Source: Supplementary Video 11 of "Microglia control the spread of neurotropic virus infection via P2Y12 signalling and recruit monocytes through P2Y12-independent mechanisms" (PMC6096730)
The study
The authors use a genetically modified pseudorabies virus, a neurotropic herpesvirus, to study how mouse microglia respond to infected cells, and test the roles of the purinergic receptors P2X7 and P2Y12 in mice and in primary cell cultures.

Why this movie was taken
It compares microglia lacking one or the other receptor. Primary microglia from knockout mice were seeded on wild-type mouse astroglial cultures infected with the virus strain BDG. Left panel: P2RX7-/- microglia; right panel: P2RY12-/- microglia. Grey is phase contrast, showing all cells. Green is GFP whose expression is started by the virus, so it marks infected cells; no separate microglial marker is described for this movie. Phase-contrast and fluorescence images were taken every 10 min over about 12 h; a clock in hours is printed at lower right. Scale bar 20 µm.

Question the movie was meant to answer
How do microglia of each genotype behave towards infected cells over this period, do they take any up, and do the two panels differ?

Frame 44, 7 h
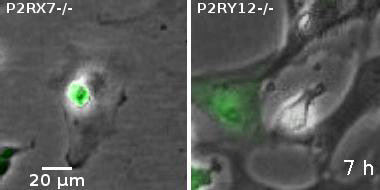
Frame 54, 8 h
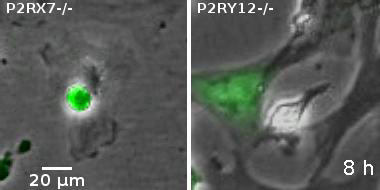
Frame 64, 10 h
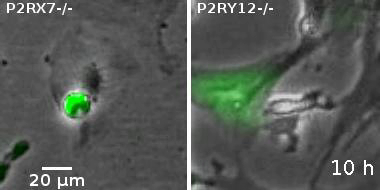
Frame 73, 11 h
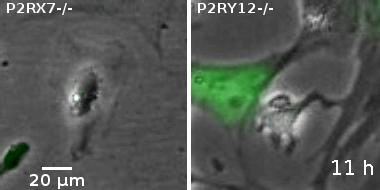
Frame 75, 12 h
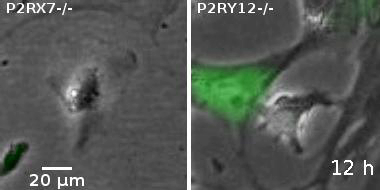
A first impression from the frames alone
Captured infected cell stays intact for about 9 h, then loses GFP and refractility together within about two images. Seen: the prey is strongly GFP-positive at frame 64. By frame 66 its GFP and bright outline are gone, leaving a dark grainy body with one bright granule, and by frame 68 this has merged with the microglial body. Known: gradual phagosomal degradation and acid quenching would not by themselves remove phase refractility. Inference: the cell membrane or a phagosome ruptured, ending a long hold. If the prey was outside, the virus-laden contents were spilled beside the microglia. If inside, a nearly intact infected cell survived in a non-degradative compartment for hours. The two cases have opposite consequences for containing the virus.

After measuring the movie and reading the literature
Captured infected cell abruptly loses its green
A virus-infected cell caught by a microglial cell stays round and green for nearly nine hours, then loses all visible green between two images ten minutes apart and collapses to a small remnant; two of the three caught cells in these films did something like this, probably because the dying cell's membrane gave way, which was not tested.

What is missing comes first. The films carry no viability dye, no microglial membrane label, no depth and no rounded infected cell away from microglia. Rupture, enclosure, cause and virus spill therefore remain untested.

What is seen is clear. A P2X7-deficient microglial cell meets a rounded infected cell, contacts it at about frame 11 and keeps it on, under or within its body until frame 64, about 8.8 h. Ten minutes later the green is gone: 79631 falls to 682. The infected cell in the other panel keeps 99% and edge material 95%, although the edge control fluctuates strongly at other times. A sphere about 18 um across is replaced by a grainy body with one bright granule, which overlaps the microglial body by frames 67-68. The first reader's step is real and faster than stated. The claim that brightness and green go together is only partly right: the prey had already dimmed in phase one to two hours earlier, in part perhaps through overlay mixing.

Two of three captured prey in two movies lost their green abruptly. In the wild-type film one prey falls to 1.6% of its segmented signal in two intervals, or to 7.7% by the whole box. The intermediate image shows a GFP-filled, phase-dark protrusion. The second wild-type prey only halves by the end. So the event does not require loss of P2X7, but no rates can be compared.

Membrane failure of a dying infected cell is the likeliest cause, about 65%. Similar protrusions mark rupture in pyroptotic macrophages (PMC6294780), and the source's Suppl. Fig. 6 legend places propidium iodide entry in neurons with little or no GFP. Late lysis of BDG-infected astrocytes is stated in earlier work (PMC3004943). Several measurements pull the other way: the emptied wild-type prey stays a bright sphere for two images, some green later returns in its remnant, and no protrusion was caught in the knockout film. Acid quenching, or a bite, could contribute.

Whether the prey was inside or outside cannot be told, so the opposite consequences for virus containment remain a question. The microglial cell shows no visible harm.

Fig. 4q already prints green prey at 5 h and none at 11 h and calls it phagocytosis. Long survival of an engulfed cell followed by death is known from entosis (PMC7822940). What is left as new is the timing, in two prey. I score it as a modest new case of a known kind.

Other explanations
1. Acid quenching in a phagosome without rupture: about 12%. For: EGFP is acid-sensitive (established knowledge), the prey ends within the microglial outline, and in wild type the sphere outlasts its green (frames 87-88). Against: here sphere and halo go in the same interval; in entotic vacuoles pH fell only 0.07-0.18 units per h (PMC7822940), though professional phagosomes can acidify faster.
2. Slow digestion hidden by clipping or display threshold: about 10%. For: green is saturated. Against: size collapse in one interval and p99 of 249 at frame 64.
3. Prey detached or moved out of focus, leaving a remnant: about 8%. For: it rides over the microglial surface and is strongly refractile. Against: a new grainy body and bright granule appear where it was, and the wild-type intermediate stays in place (frames 86-89).
4. Microglia bit or split the prey: about 3% as the full account; the wild-type protrusion fits (1 of 2 abrupt events), the one-interval loss here does not need it.
5. Channel dropout, splice or bleaching: about 2% (the edge control is noisy).
Virus-driven lysis and killing by the microglia are not separable.

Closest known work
Nearest: PMC6096730 (source, opened in passages). Same cells, virus and event; Fig. 4q shows before and after, and Suppl. Fig. 6 (legend) ties GFP decay to annexin V and PI entry in neurons. Left as new: only the timing (about 8.8 h hold, loss within 10 min in one prey and within 20 min in a second) and the wild-type intermediate.
PMC7822940 (opened in passages): entosis; living cells in vacuoles, then death with falling pH, over up to >10 h. Same: long hold, then death. Differs: cell lines forming cell-in-cell structures, gradual pH change, no virus or microglia.
PMC6294780 (opened in passages): balloon-like protrusions at membrane rupture in pyroptotic macrophages; not prey.
PMC3004943 (opened in passages): BDG in astrocytes; virus release 'primarily during lysis' at later stages; no single-cell GFP loss in the passages read.
PMC4553390 (opened in passages): zebrafish microglia clear laser-killed neurons, 251 min on average.
PMC10438464 (opened in passages): microglial uptake of HSV1-infected neurons, mainly by flow cytometry.
PMC5617392 (abstract in search only): live B cells die after phagocytosis.

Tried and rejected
Dropped or re-scaled green channel (unlikely: other green cells persist, though one control is noisy). Focus jump (microglial body and debris stay sharp). Steady GFP rise before loss (not used: clipped and mixed with phase). Need for P2X7 loss (not supported: one wild-type prey shows a similar step; no rate can be compared from 1 and 2 prey). Phagosome rupture (no visible harm to the microglial cell up to frame 75; not a direct test). Videos 5, 7 and 8 as free-cell controls (unusable). The P2RY12-/- panel as a negative control: 0 of 1 uncaptured infected cell lost its green, but it is flat, not rounded, so a weak control.

